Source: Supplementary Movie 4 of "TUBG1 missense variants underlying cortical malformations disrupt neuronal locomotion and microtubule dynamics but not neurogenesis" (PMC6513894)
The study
The authors put human TUBG1 (γ-tubulin 1) variants into the developing mouse cortex by in utero electroporation, and also use a knock-in mouse and cultured cells, to test what the variants do in cortical development.

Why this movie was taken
It is one of a set comparing empty vector, normal TUBG1 and two variants; this one is Thr331Pro. Neuronal precursors of Swiss mouse embryos were electroporated at E14.5 with TUBG1-Thr331Pro under the neuron-specific DCX promoter, plus a GFP reporter under the neuronal NeuroD promoter. Green is GFP, filling electroporated neurons; other cells are unlabelled. Slices (300 µm) were cut at E16.5, cultured about a day and imaged by confocal microscopy. Single panel. The methods give one z-stack (40-50 planes, 0.5 µm apart) every 30 min for 10 h, but the file has only 14 frames, so its exact interval and span are unsure. No clock, scale bar or layer labels are visible.

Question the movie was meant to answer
How do neurons expressing this variant behave over time in the slice, in position, movement and shape?

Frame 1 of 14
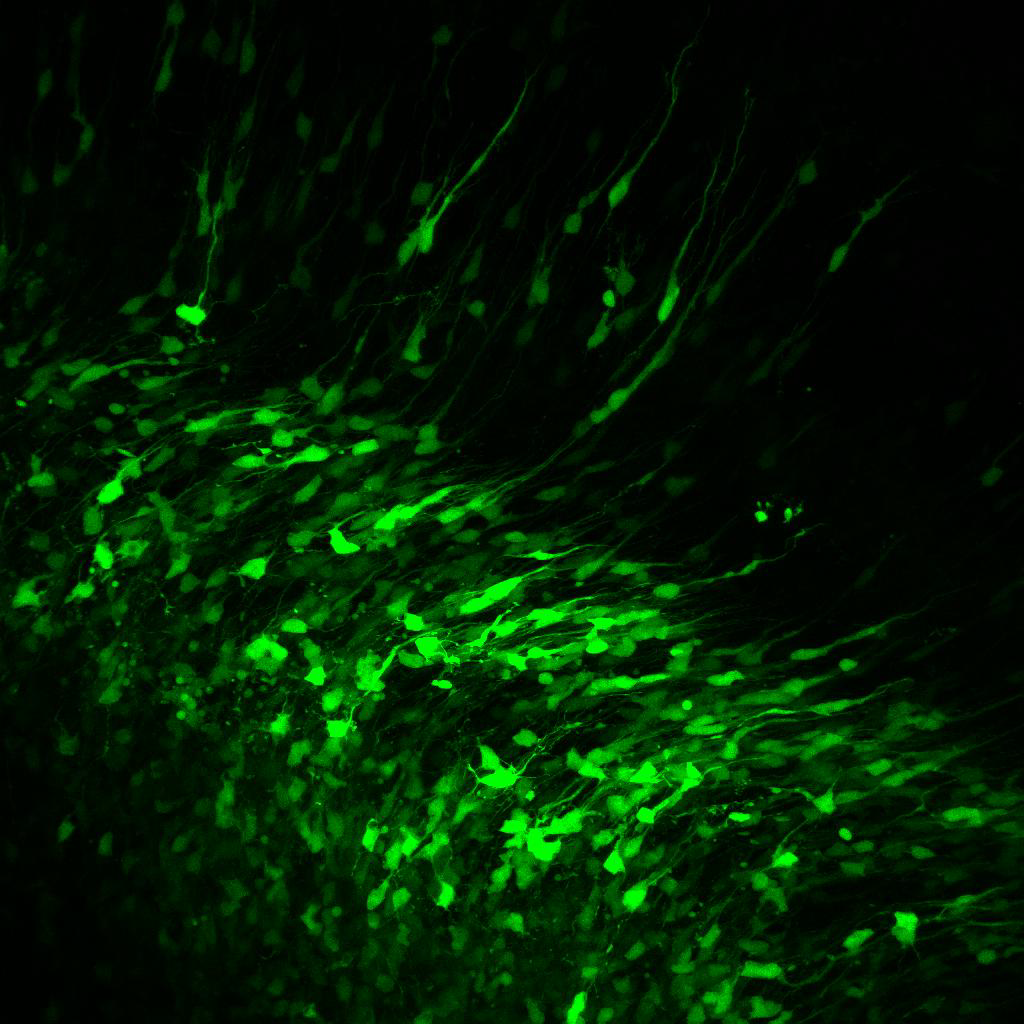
These are newborn cortical projection neurons about three days after electroporation. Such neurons normally leave the germinal zones by the ventricle, pass through a multipolar stage in the subventricular and lower intermediate zones, then become bipolar and climb radial glia toward the pia. A leading process extends ahead, the centrosome advances into it, and microtubules and motors help bring the nucleus after it in jumps. γ-Tubulin, in ring complexes, nucleates microtubules and is concentrated at the centrosome, so Thr331Pro could disturb this machinery. Because the DCX promoter limits the variant to neurons, the experiment mainly probes migration rather than progenitor division.

At the start, labelled neurons are spread unevenly along this route. Most crowd into a deep band, probably the subventricular and intermediate zones, where irregular cells with several short processes lie among spindle-shaped cells, many slanted along the band. Fewer have entered the sparser territory beyond, probably the cortical plate, but those look polarised, with slender somata and long leading processes pointing outward, presumably toward the pia. Thr331Pro neurons can therefore adopt bipolar shape. One frame cannot tell whether the deep cells are stalled, slow or simply in transit; GFP marks neurons but does not measure the variant's level.

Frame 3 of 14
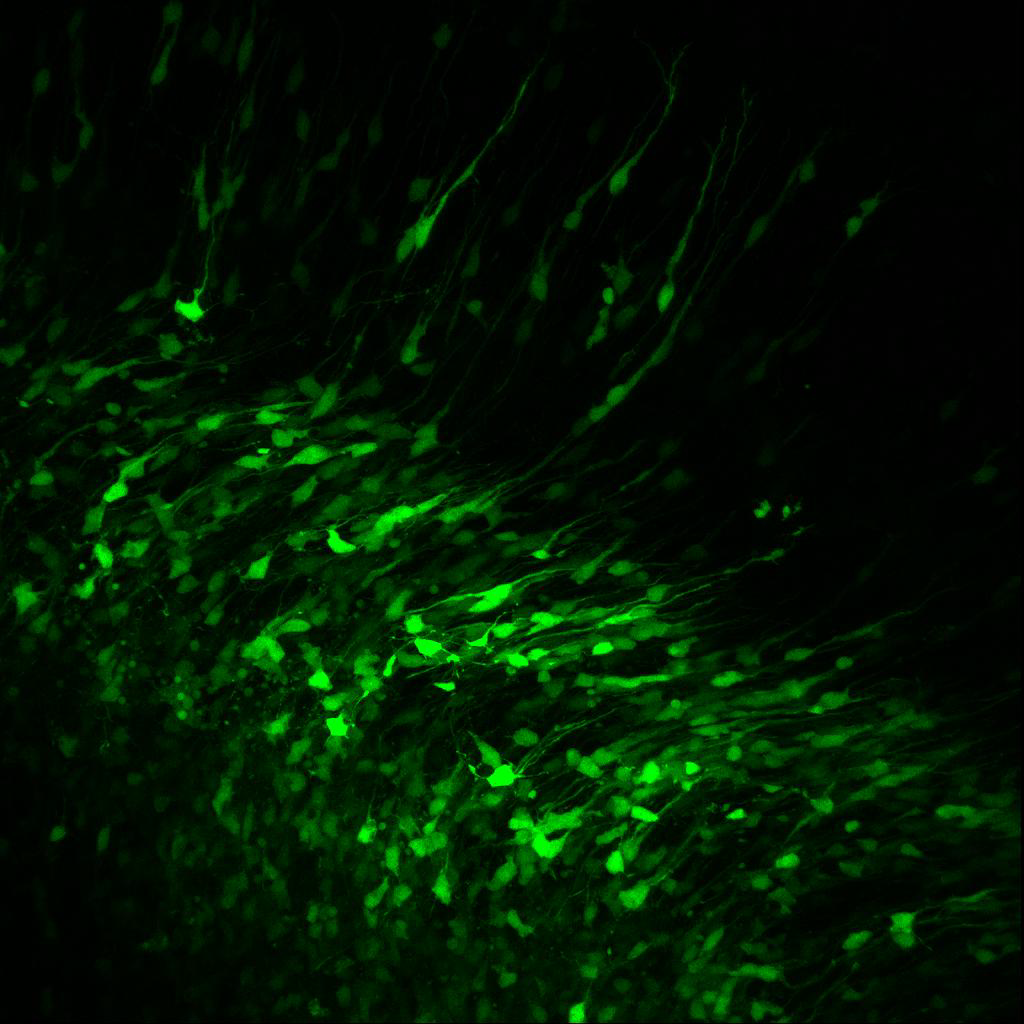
Two frames on, most Thr331Pro neurons have stayed put while continuing to reshape their processes, but two outer bipolar cells clearly advance. The fainter one travels farther, its soma moving outward at both steps by nearly two soma lengths in all. The brighter one moves about one soma length, mostly in the first step, and comes up just behind a swelling in its leading process, which stays a separate body. Such a dilation normally receives the centrosome before the nucleus follows (PMC8353494), so this move-then-slow pattern fits nucleokinesis, though neither organelle is labelled and a second cell could look like the swelling. The variant therefore does not abolish translocation in every cell.

Other polarised cells shift much less. One has forked its leading tip with little net soma movement, so tip exploration continues without the soma following. In the deep band, a spindle-shaped neuron lying along the band now sends processes outward, while a large multipolar neuron stays in place with its branches. Pauses are normal in migration, so this short interval cannot establish an arrest. The general dimming could be bleaching or focus and should not be read as cell loss.

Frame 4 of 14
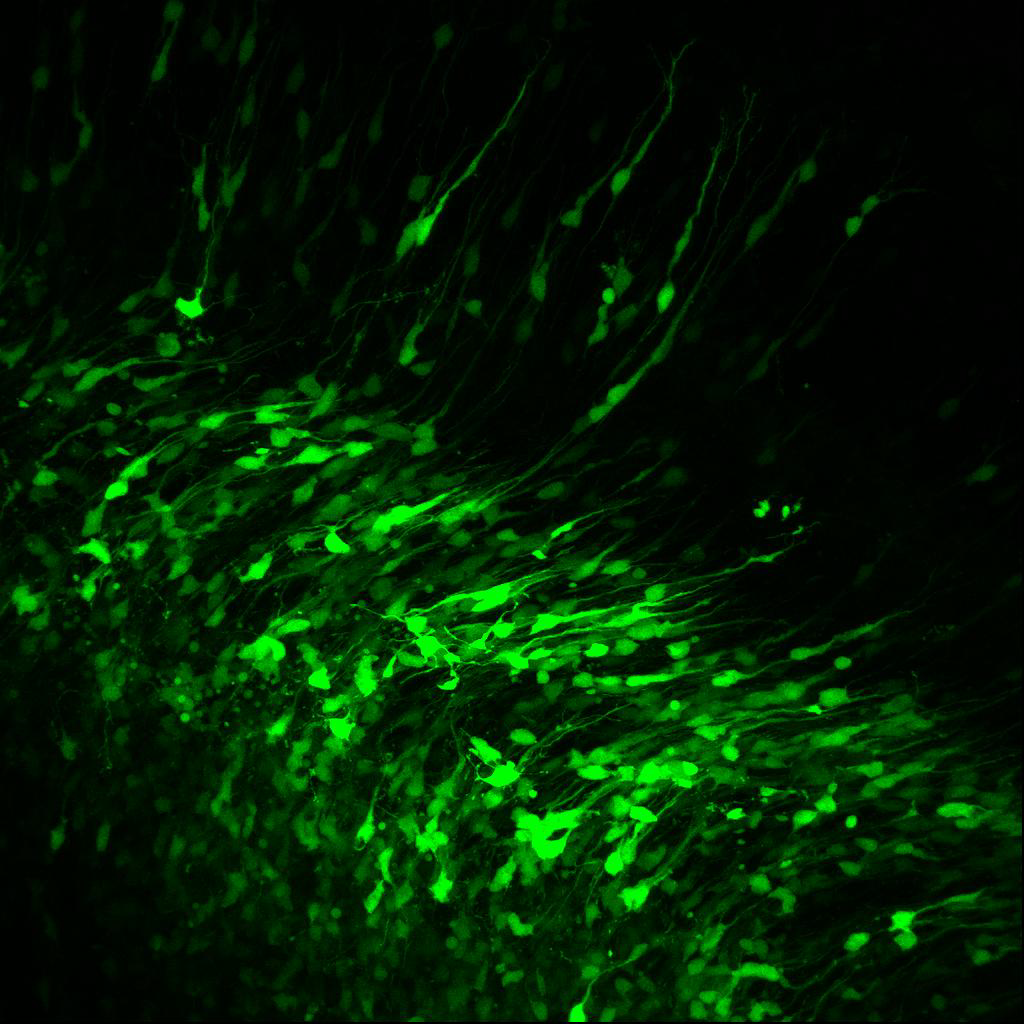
Thr331Pro neurons keep remodelling their processes while nearly all their somata hold position, so exploration continues with little nuclear displacement. In the outer territory, the bipolar cells hardly move although some leading tips lengthen slightly. The cell that advanced earlier is among those now resting, if it is still being followed correctly.

In the deep band, the large multipolar neuron stays in place: its soma flattens and its short processes curve, but it does not settle on one leading process. Nearby irregular cells also bend or extend branches without leaving. One small neuron near the band's outer edge now has a bright elongated swelling in the process ahead of its soma. This may be the dilation that precedes nuclear entry, though a neighbouring cell sliding into line could look the same.

Motor and actin activity at the tips is probably intact, while soma translocation is infrequent; pausing remains possible. The signal has brightened again, so bleaching alone cannot explain the earlier dimming.

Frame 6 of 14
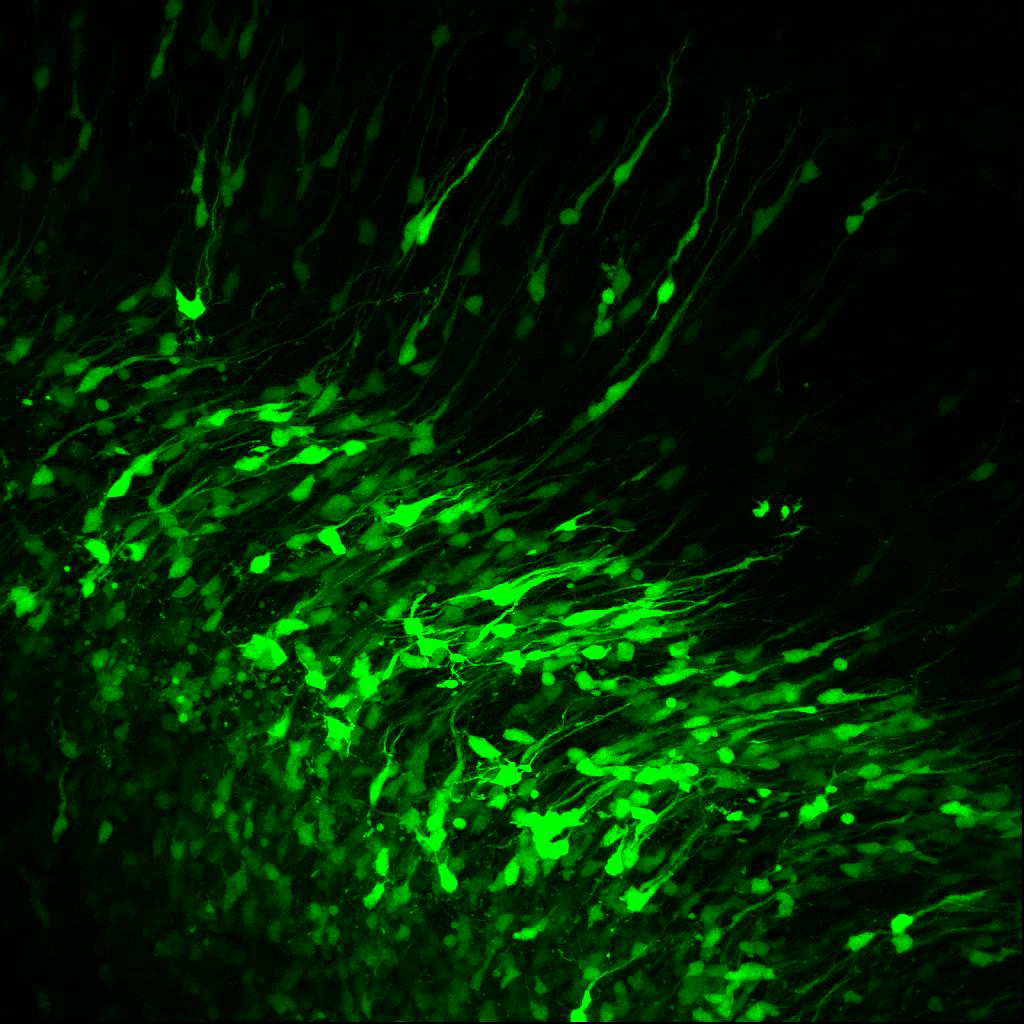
A few Thr331Pro neurons in the deep band now move their cell bodies, while most neighbours reshape processes without travelling. One slender neuron first stretches into its leading process with its rear still in place, then its rear catches up in a jump, below a forked tip. Nearer the ventricle, a compact neuron that had put out a leading process elongates, advances more than a soma length outward over the two steps and sheds its tail, ending with a forked process ahead. That stretch-then-follow order is what nucleokinesis predicts. At the band's outer edge, the earlier swelling now looks like the soma, with branches ahead and the small body behind it fading, which also supports translocation, though no nucleus is labelled.

The large multipolar neuron still stays in place, extending several fine processes at once. Another irregular cell loses most of its long sideways process as a short outward one appears, and a spindle-shaped neuron broadens and sprouts extra projections. These cells are probably still testing directions, and shape can fluctuate rather than progress simply from multipolar to bipolar.

The outer bipolar somata scarcely move. Expressing neurons can therefore complete translocation steps, but do so sparsely and unevenly; whether that is abnormal requires the control movies.

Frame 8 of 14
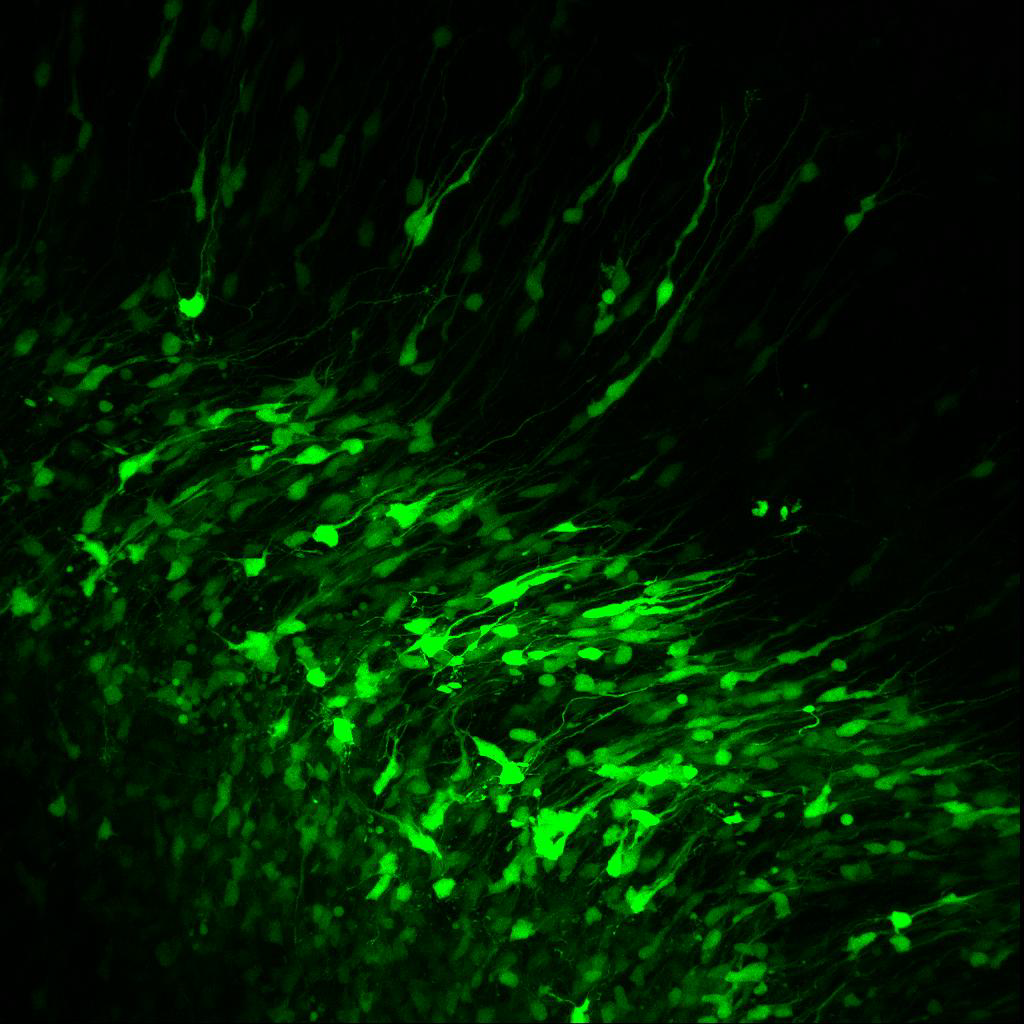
Several deep-band Thr331Pro neurons now reorganise toward a polarised shape, mostly without moving their cell bodies far. The large multipolar neuron loses its short radiating branches and becomes smoother and more compact, pressed against an elongated neighbour, while its soma stays put. Long processes run outward from beside it, though crowding leaves it uncertain that all of them are its own. Nearer the band's outer edge, a second irregular neuron withdraws short branches as long outward processes appear; it too stays in place. The slender neuron seen travelling before is the exception, gaining roughly another half soma length outward.

Such choices are not always kept: another irregular neuron sends a process toward the ventricle, then loses most of it one frame later. Actin and microtubule remodelling probably drives these trials, with one process stabilised when it wins. Since the nucleus normally follows later, the lag could be ordinary sequence or weak centrosome–nucleus coupling.

Most outer bipolar somata again barely move. In one of them, the pinched neck between the soma and a forward swelling widens and the soma edges outward, which may be a nuclear step beginning.

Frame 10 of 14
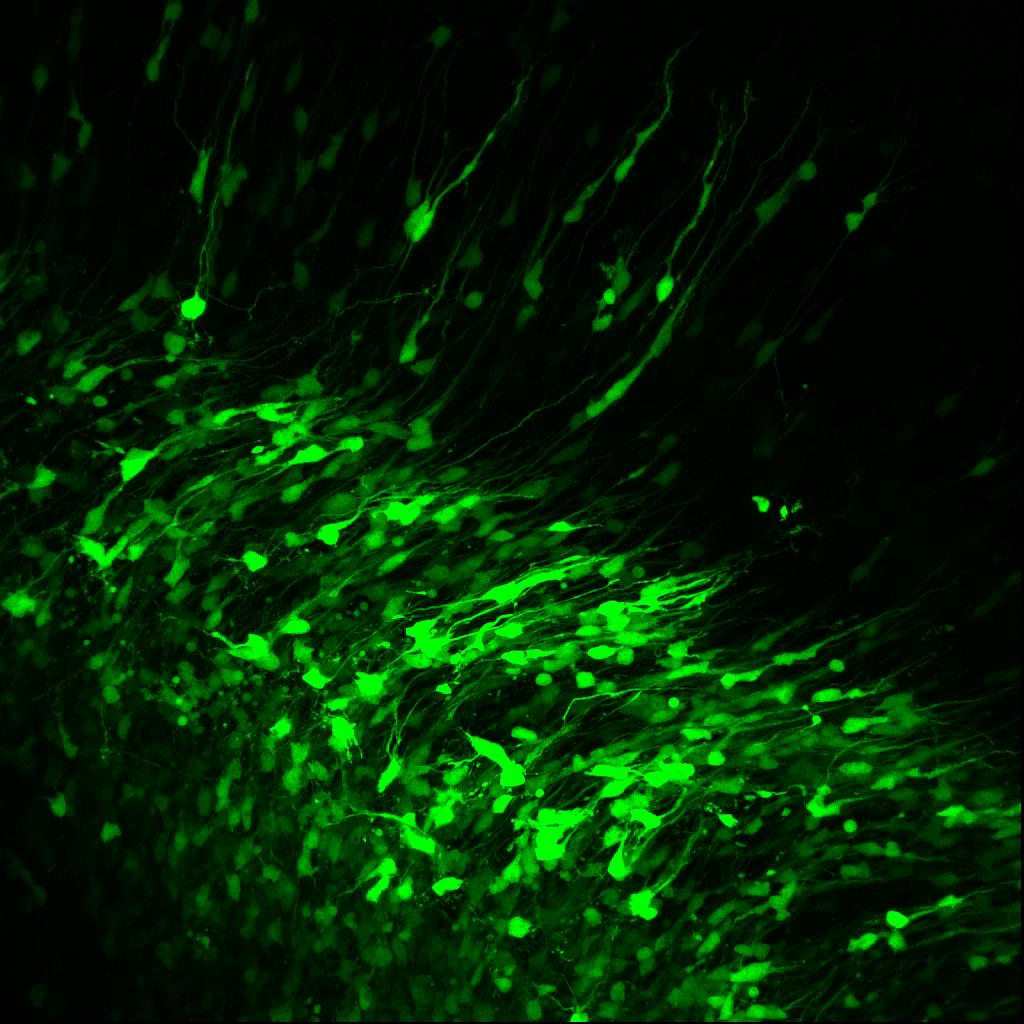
One outer Thr331Pro neuron completes a clear nuclear step. Its cell body had sat behind a pinched-off swelling in the leading process; it now draws forward into that swelling, leaving one compact soma almost a soma length farther out and only a thin tail behind. This is the pattern expected when the nucleus follows into the dilation, although a second cell merging from behind in projection cannot be excluded. A fainter outer cell creeps forward, while most of its neighbours stay almost still with active tips.

In the deep band, the slender neuron makes one more short advance and then stops against neighbouring cells. A large irregular neuron near the band's outer edge loses nearly all of a looping side process while its outward processes persist, which looks like selective pruning, probably driven by local actin and microtubule turnover.

Polarisation is not one-way. Toward one end of the band, an elongated neuron broadens into an angular cell, while deeper down another lengthens a curved process along the band rather than toward the plate. The large formerly multipolar neuron has not moved, and the bright outer stretch of the long process beside it no longer visibly joins its soma, so it cannot be called stably polarised. The brighter signal exaggerates cell size, so I discount apparent swelling.

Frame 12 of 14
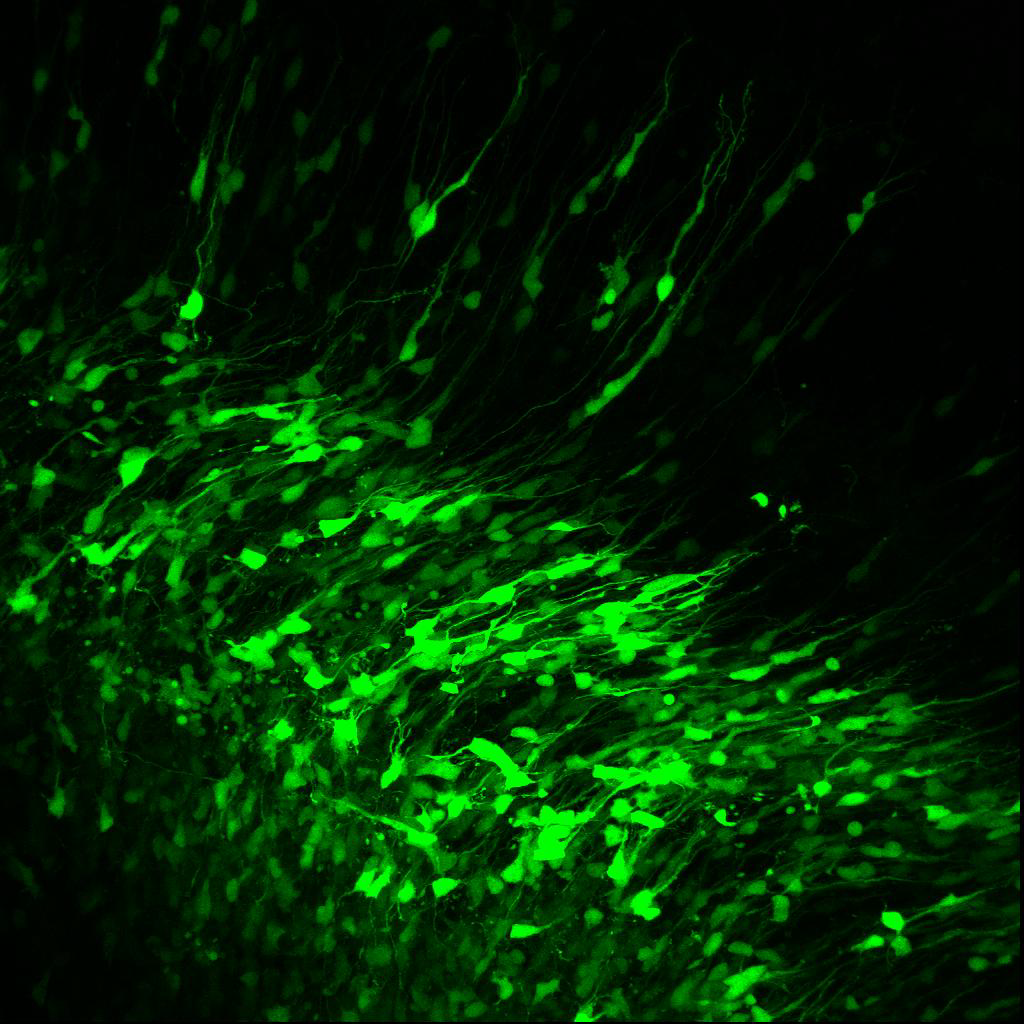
Most Thr331Pro neurons still remodel their shape in place, though one in the deep band probably translocates. A long spindle body, lying ahead of the irregular neuron that keeps its outward processes near the band's outer edge, separates into two bodies along one axis. The forward one is clear of the rear one in the first of these two frames and nearly stops in the second. This fits one soma moving past another, but a dilation ahead of a single soma would look similar. The irregular neuron behind them keeps its thick outward process without following it.

Polarisation remains reversible and mixed. Near one end of the band, the angular neuron becomes a teardrop with an outward process, while another appears to extend an outward arm, although an adjoining cell could give the same outline. Deeper down, the large formerly multipolar neuron and the elongated neighbour lying across the route look like one thick body. That body's tapered tip becomes blunt, and a process runs from it back toward the ventricle, so this pair is not oriented for outward travel.

Most outer bipolar somata, including the one that had just stepped forward, stay nearly still beneath persistent, branched leading tips. Process growth probably does not limit their travel; soma movement or a normal pause is the likelier explanation.

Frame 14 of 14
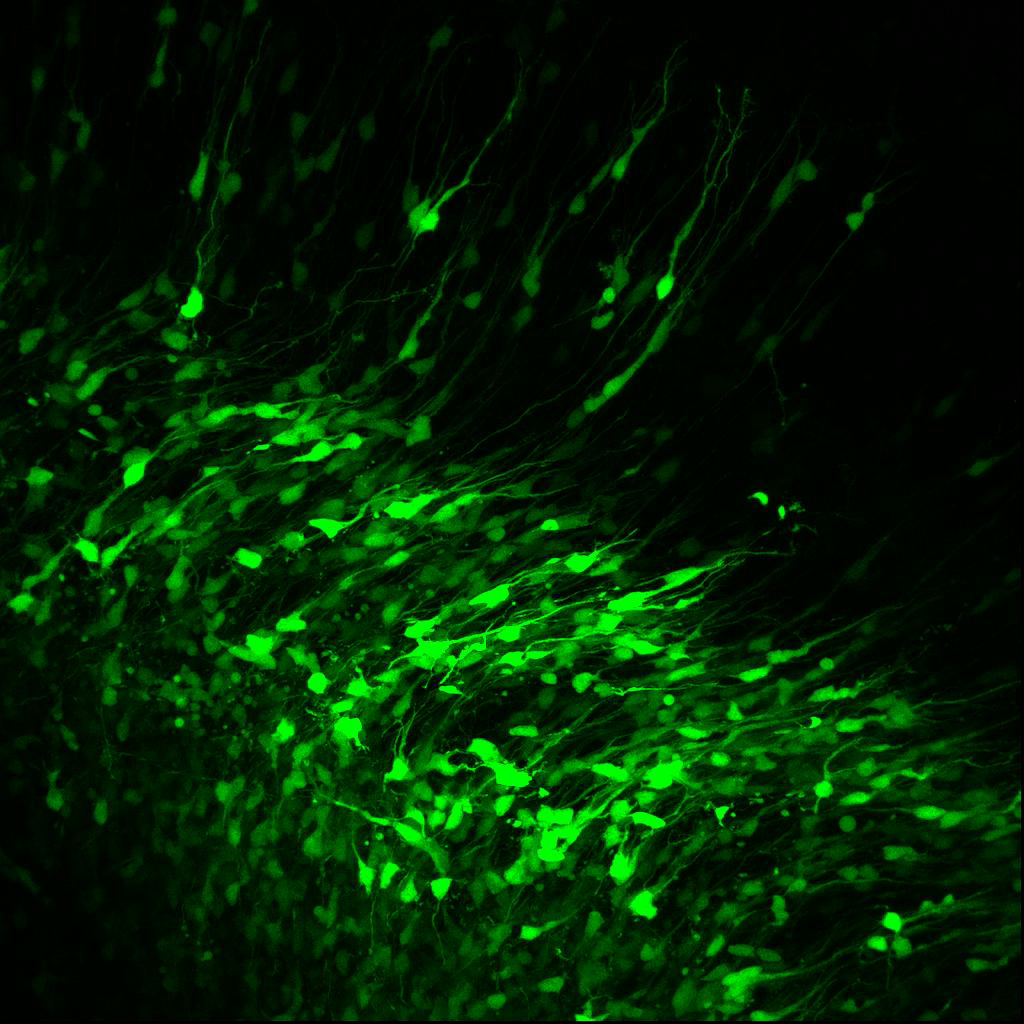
Over the last two frames, Thr331Pro neurons still spend most of their visible activity on shape rather than travel. In the deep band, where the slender neuron had come to rest, an irregular mass of overlapping cells resolves: one streamlines into a spindle and moves outward by less than a soma length, leaving a small angular neighbour behind. The irregular neuron farther back keeps its thick outward process but its soma remains in place. The thick body lying across the route parts into two lobes with short ragged processes. These are most simply the formerly multipolar neuron and its elongated neighbour becoming distinct again, so the first is once more multipolar and has gained no ground; division is unlikely for a neuron. The star-shaped cell at the band's outer edge dims, which may be only focus.

Most outer bipolar somata remain nearly still beneath long leading processes, some forked, while one fainter cell keeps creeping toward a stationary soma ahead. Across the movie, polarisation and occasional complete translocation steps persist, so the variant does not block nuclear movement outright. Infrequent soma movement could reflect impaired microtubule-dependent nuclear coupling or ordinary long pauses. This movie shows neither centrosomes nor microtubules, so the cause stays open.

